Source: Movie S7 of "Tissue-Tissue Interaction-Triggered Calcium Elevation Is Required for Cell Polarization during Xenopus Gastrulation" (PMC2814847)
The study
The authors culture explants from Xenopus laevis embryos, place different tissues in contact or apply mechanical stimuli, and examine calcium and cell polarity in chordamesodermal cells.

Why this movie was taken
It is part of the tests of mechanical stimulation. An animal cap made to become chordamesoderm by nodal mRNA injection is pushed gently with a glass needle held on a three-dimensional manipulator; the tip was rounded in a flame to avoid wounding cells. No other tissue is conjugated in this test. Green is the calcium indicator G-CaMP (brighter when calcium rises); red is taken to be membrane-RFP, the membrane marker co-injected in the other explants. No fluorescent label is described for the needle. Single panel, 14 frames. No clock or scale bar is printed, and the frame interval for this movie is not stated; the related still figure is timed in seconds. Explants were generally mounted on fibronectin-coated glass.

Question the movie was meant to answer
Does calcium in the chordamesodermal cells change when the tissue is pushed with the needle, and if so when, in which cells, and for how long?

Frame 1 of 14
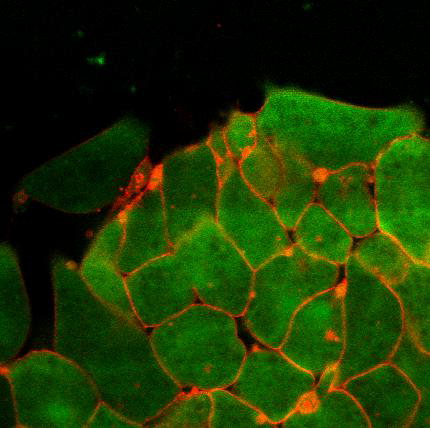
This explant is animal cap ectoderm that nodal signalling has redirected into chordamesoderm, the tissue that forms notochord and, in the embryo, elongates the body axis as its cells polarise and intercalate. Its large, yolky cells adhere along shared membranes outlined by membrane-RFP, with small fluid-filled gaps where several cells meet. Resting cells in general keep cytosolic calcium very low by pumping it out or into the ER. Pushing could raise it through stretch-sensitive channels, through IP3-driven release from stores, or through a signal passed between neighbours; G-CaMP reports the rise but not its source. The blunt needle tests whether force alone, with no other tissue in contact, is enough. The tissue isn't naive: this frame is also the last frame of Movie S6, taken after a first push and withdrawal of the needle.

For now the tissue appears to be at rest. G-CaMP is dim to moderate and fairly even within each cell, and no cell or group flares as in a calcium transient. The large cell at the free margin and its neighbour are brighter than the loosely attached cells on the opposite flank, but injected mRNA is inherited unevenly, so this could reflect indicator dose as easily as calcium; only change over time will tell. The margin cells have continuous outlines and show no obvious indentation. The needle is unlabelled, so contact must be inferred from cell deformation.

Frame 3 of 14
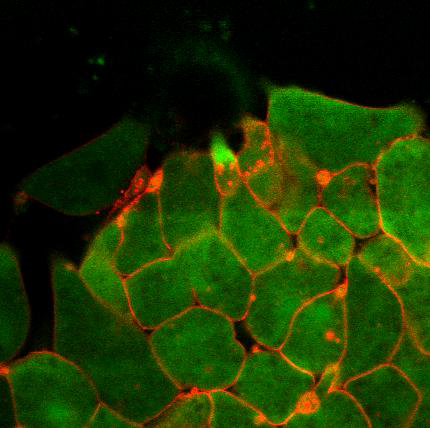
The needle has now reached the margin, and the first calcium response appears in the cell beside it. Between frames 2 and 3 a faint-rimmed round shadow, probably the tip, arrives at the free edge. The small cells there are pushed inward by about a tenth of a large cell's width, while deeper cells move far less. The round, vesicle-rich cell is shoved sideways and a gap opens beside it. One small cell on the other side of that gap now flares in G-CaMP at the end facing the needle, while its inner half, with its own membrane-RFP-positive vesicles, stays at its resting level.

Such a local start fits calcium entering through stretched membrane or leaving nearby stores before it spreads. Compression bringing new cytoplasm into focus could add to the brightness, and a small membrane tear cannot be excluded.

The large margin cell loses about a fifth of its signal, most near its free edge. The dimming runs as a band along the margin without following cell borders, so the needle probably shades it and it isn't a calcium fall. Cells deeper in the explant keep their earlier level. So there is no tissue-wide response yet, and any relay between cells would have to follow later.

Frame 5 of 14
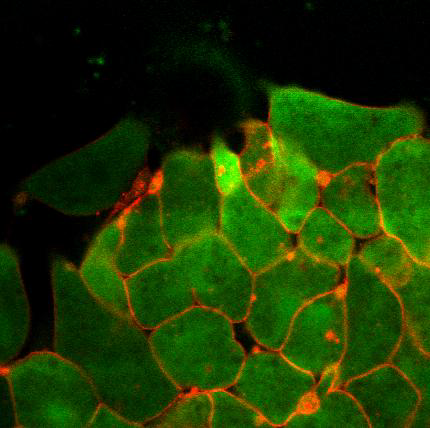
Calcium has now swept through the first responding cell, a second cell has begun its own rise, and by frame 5 several neighbours start to follow. In the small cell, G-CaMP spreads from the end facing the needle to fill the whole cell by frame 4, including the vesicle-bearing inner half, and it stays high in frame 5. The cell outlines barely move meanwhile, so refocusing by compression is now a weaker explanation. The inward spread fits calcium diffusing from the stimulated end, probably amplified by release from ER stores.

The second cell lies beyond the round, vesicle-rich neighbour. It brightens first as a thin strip at its outer end in frame 4, then patchily down to its inner corner in frame 5. The cell between them stays dim, so a simple cell-to-cell relay in this plane is unlikely. Separate stimulation by the needle, with different delays, or a relay out of plane could explain it.

In frame 5 the cell just inward of the first responder also begins to brighten, starting at their shared border. The large margin cell rises at its end near the needle, and the tall margin cell on the first responder's other side rises slightly. The response is therefore spreading beyond the first two cells, while cells deeper in the explant hold their level.

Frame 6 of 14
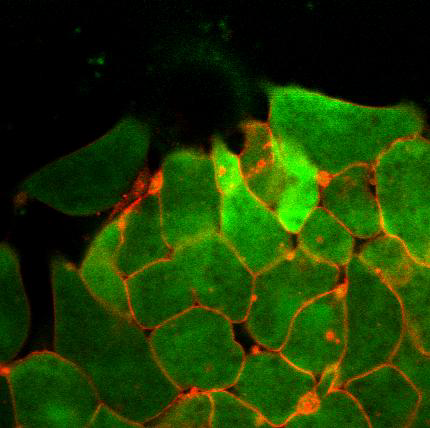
The calcium response is now strong in the second cell and spreading through a wider group, while the first cell has just started to recover. In the second cell, G-CaMP joins from patches into a nearly continuous bright signal reaching its inner corner. The first cell dims a little but stays far above rest, as expected if pumps begin returning calcium to the ER or out of the cell, though the indicator's own kinetics also shape this decay.

The cell just inward of the first responder rises further, with the signal advancing from their shared border toward its inner end. The large margin cell brightens mainly at the end nearer the needle, and the tall margin cell on the first responder's other side also rises clearly. Each touches an active cell, so a relay through gap junctions or a released messenger is plausible, but delayed responses to the push would look similar. An arc of membrane-RFP rounds off the inner end of the first responder, so the signal seems to pass between two cells, although an oblique border could blur the boundary.

On the opposite flank, the loosely attached cell and a small cell at the free edge begin to brighten too. The vesicle-rich cell stays dim, and cells deeper in the explant hold their level, so contact with an active cell alone does not predict the response.

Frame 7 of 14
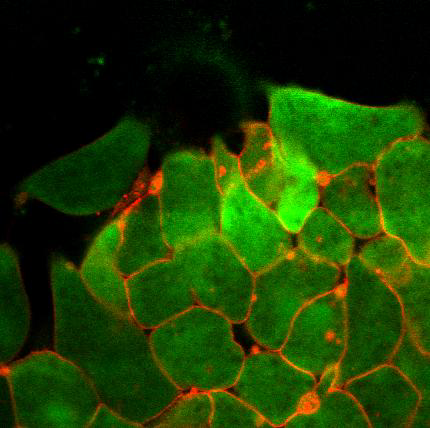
The calcium response has now spread along much of the free margin, with cells at different phases. In the first responder, G-CaMP has lost most of its rise and is close to rest, exposing its membrane-RFP vesicles again, as expected if pumps are clearing the calcium. Its outline is still there, so there is no sign of rupture, although a small leak of indicator can't be excluded.

The inward neighbour is still rising through most of its body, most strongly on the side below the first cell. This contrast argues against cytoplasmic continuity between the two. The order, with a front advancing away from the shared border, fits a relay, but a slower direct response to the push remains possible.

The second cell stays high, brightest at its inner end, so transient duration differs between cells. The large margin cell rises further, now along much of its outer border, and the tall margin cell beyond the first responder keeps rising.

On the opposite flank, the loosely attached cell and the small cell at the edge brighten more, and the outer tip of a large flank cell begins to rise. A cell between the tall margin cell and the small flank cell stays at rest. A messenger released into the medium, such as ATP, could skip it, but so could uneven sensitivity to the push. The vesicle-rich cell and the cells deeper in the explant stay near their earlier level.

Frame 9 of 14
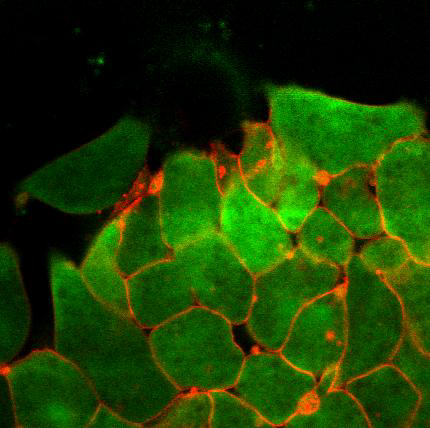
The cells near the needle are now mainly recovering while calcium is still rising farther along the margin, although the needle shadow and the cell outlines around it have hardly moved. Calcium falling under a maintained push suggests that the cells respond to the onset of force and then adapt, with pumps outpacing entry and release, though the force itself isn't measured.

The second cell loses G-CaMP signal steadily from its outer part inward, leaving a bright inner tip by frame 9. It clears in the order it rose, as expected if each region runs a similar transient with a delay. The large margin cell eases back first at its end near the needle. The inward neighbour of the first responder stays high, its signal becoming more even toward its inner end, so its slower transient has reached a plateau.

On the opposite flank, the loosely attached cell, the small edge cell and the tall margin cell reach their highest signal in frame 8. The large flank cell's outer tip then reaches about twice its resting signal in frame 9, with no matching rise in membrane-RFP, so this is probably a late calcium response and not a focus shift. It comes last and lies far from the needle, which favours a spreading signal over direct contact.

The first responder falls to about half its resting level and its outer tip withdraws. Indicator lost through a membrane tear could explain this; displaced cytoplasm is the main alternative. Cells deeper in the explant stay nearly steady.

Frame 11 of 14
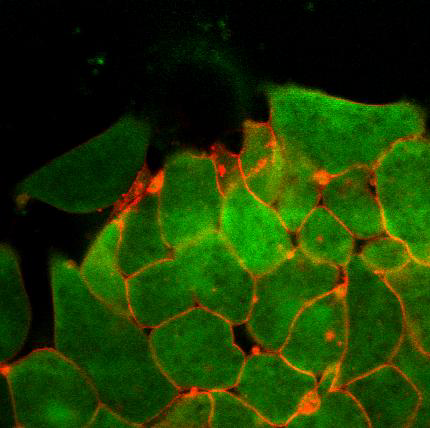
The responding cells are now clearing calcium together, except that the latest one is still passing its response inward. In the second cell, the bright inner tip fades in frame 10, and by frame 11 only a modest G-CaMP rise remains there, continuing its outer-to-inner recovery. The inward neighbour of the first responder leaves its plateau more slowly: its signal falls fairly evenly through the cell, yet it remains among the brightest. The large margin cell, the tall margin cell and the loosely attached cell also ease back.

Uniform dimming suggests that pumps are removing calcium throughout the inward neighbour. Its slower recovery could reflect a later start, prolonged store release or weaker pumping; this movie can't separate these.

In the large flank cell, the outer tip fades while its interior brightens weakly, so the response moves from the free end inward, as it did in the first two cells. Such a travelling rise fits calcium better than a change of focus. It is weaker deep in the cell, as expected if the signal is poorly renewed on the way.

The first responder stays at about half its resting signal. The needle shadow and the cell outlines stay in place, which fits adaptation to sustained contact. Most deeper cells remain near their earlier level, so the wave has not crossed the explant.

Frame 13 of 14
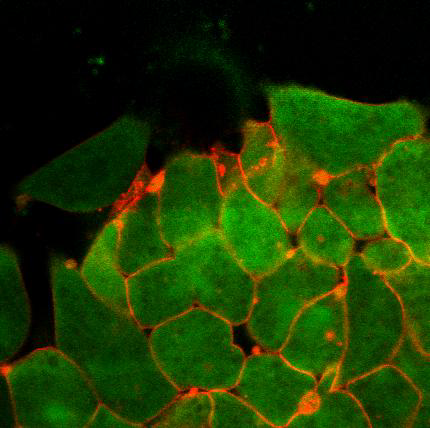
The responding cells are still returning toward rest, and the tissue doesn't respond again although the needle shadow stays in place. The inward neighbour of the first responder loses G-CaMP signal steadily and evenly through frames 12 and 13. It is now only modestly brighter than the cells around it, as expected if pumps outpace any remaining entry or store release. The large margin cell dims again, the second cell's remaining trace weakens, and the cells of the opposite flank lose signal together, the large flank cell mainly at its outer tip. The duration in seconds can't be given without the frame interval.

The first responder is the exception: it doesn't recover but stays near half its resting G-CaMP signal, although its membrane-RFP outline and vesicles remain. That pattern fits loss of soluble indicator through a torn membrane that may since have resealed, though cytoplasm squeezed out of the focal plane would look similar. A transient that reverses in all the other cells argues against lasting damage to the tissue as a whole, but a wound to this one cell could have helped start the spread.

In the round, vesicle-rich cell, which never flared, the membrane-RFP spots along its inner border separate a little by frame 13. This could be vesicle movement or a small focus change, and nothing links it to calcium. Cells deeper in the explant hold their level.

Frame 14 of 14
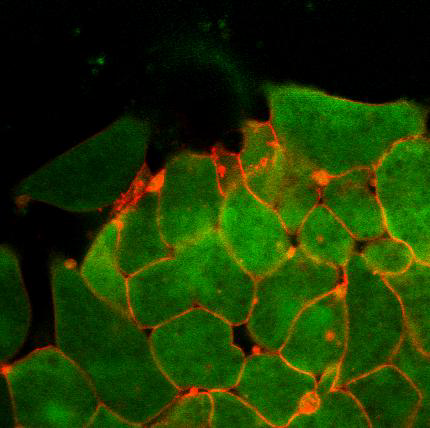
The tissue is still settling toward rest, and its calcium response ends here without a second rise while the needle shadow remains at the margin. The inward neighbour of the first responder dims slightly again but keeps about a third of its rise, so its slow clearance isn't complete. The tall margin cell, the loosely attached cell and the flank cells also keep part of theirs. The large margin cell eases slightly, and cells deeper in the explant hold their level. The first responder remains near half its resting G-CaMP signal.

The membrane-RFP spots along the inner border of the vesicle-rich cell look like a ragged streak again, so their separation in frame 13 was probably small vesicle movement or focus.

Overall, G-CaMP reports a rise that begins beside the needle and spreads over several frames to cells along the free margin, reaching the opposite flank last, then fades. This supports a push being enough to raise calcium without another tissue. The outward order fits a relay or a diffusing messenger better than independent direct stimulation of every cell. It doesn't identify the calcium source or show whether polarity changes, since cell shapes barely alter after the initial push, and a wound in the first cell remains possible.

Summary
This nodal-induced chordamesoderm normally keeps cytosolic calcium low by pumping it out or into the ER. A push can raise calcium through stretch-sensitive entry, store release or a signal between cells, and pumps then restore rest.

The tissue was quiet in frames 1 and 2. The needle's probable shadow reached the margin between frames 2 and 3, and a small cell there flared at the end facing it. Calcium filled that cell by frame 4, stayed high through frame 6 and had largely fallen by frame 7. A second cell, beyond a vesicle-rich neighbour that never flared, rose from frame 4, was strong in frames 6 and 7, and cleared from its outer part inward. From frame 5 the response spread to the first cell's inward neighbour, the large margin cell and the tall margin cell on the other side. From frame 6 it reached a loosely attached cell and a small edge cell on the opposite flank. A large flank cell came last, its outer tip doubling by frame 9 before the rise moved inward. Most deeper cells stayed steady. By frame 14 several cells kept part of their rise, while the first cell was at about half its resting signal. No frame interval is given, so times are frame numbers.

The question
Yes, calcium rises after the push, and it spreads: at least eight cells respond, mostly along the free margin. Frames 1 and 3 show the onset with contact, frames 5 to 7 the spread to neighbours, and frame 9 the far flank. The first transient lasts about five frames, the second about eight, and the inward neighbour's at least ten. Duration in seconds is unknown. The tissue had been pushed just before: frame 1 is the last frame of Movie S6. In that push the large margin cell, the tall cell and the loose cell rose, but the first responder here and its inward neighbour did not, so the same tissue responds differently to each push. An unlabelled needle, unmeasured force and no untouched control limit proof of cause, and wounding of the first cell isn't excluded.

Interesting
1. The first responder ends at about half its resting G-CaMP signal while its membrane-RFP outline remains. In Movie S6 the same cell dimmed less under the needle and recovered after withdrawal. This could mean indicator leakage through a small tear or displaced cytoplasm. The dimming is clear; the cause is uncertain. It matters because tearing the membrane of a single corneal epithelial cell can start a calcium wave in its neighbours [PMC11023258]. A membrane-impermeant dye in the medium would test it.

2. The vesicle-rich cell stays dim between the two early responders, and another cell stays at rest between the tall margin cell and the small flank cell. So contact alone doesn't set the response. These cells may lack sensitivity, have poorly filled stores or carry little indicator. I am fairly sure they don't flare, but not why. Ionomycin would test the indicator, and controlled pushes on single cells would test sensitivity.

3. The response moves outward, and in the inward neighbour it advances from the border shared with the first cell. Farther away it skips a cell and reaches a loosely attached one, which suggests a messenger in the medium such as ATP, though the needle may touch the loose cell. The order is clear; the route is a guess. Blocking gap junctions or purinergic receptors, removing external calcium and blocking IP3 receptors would separate these.

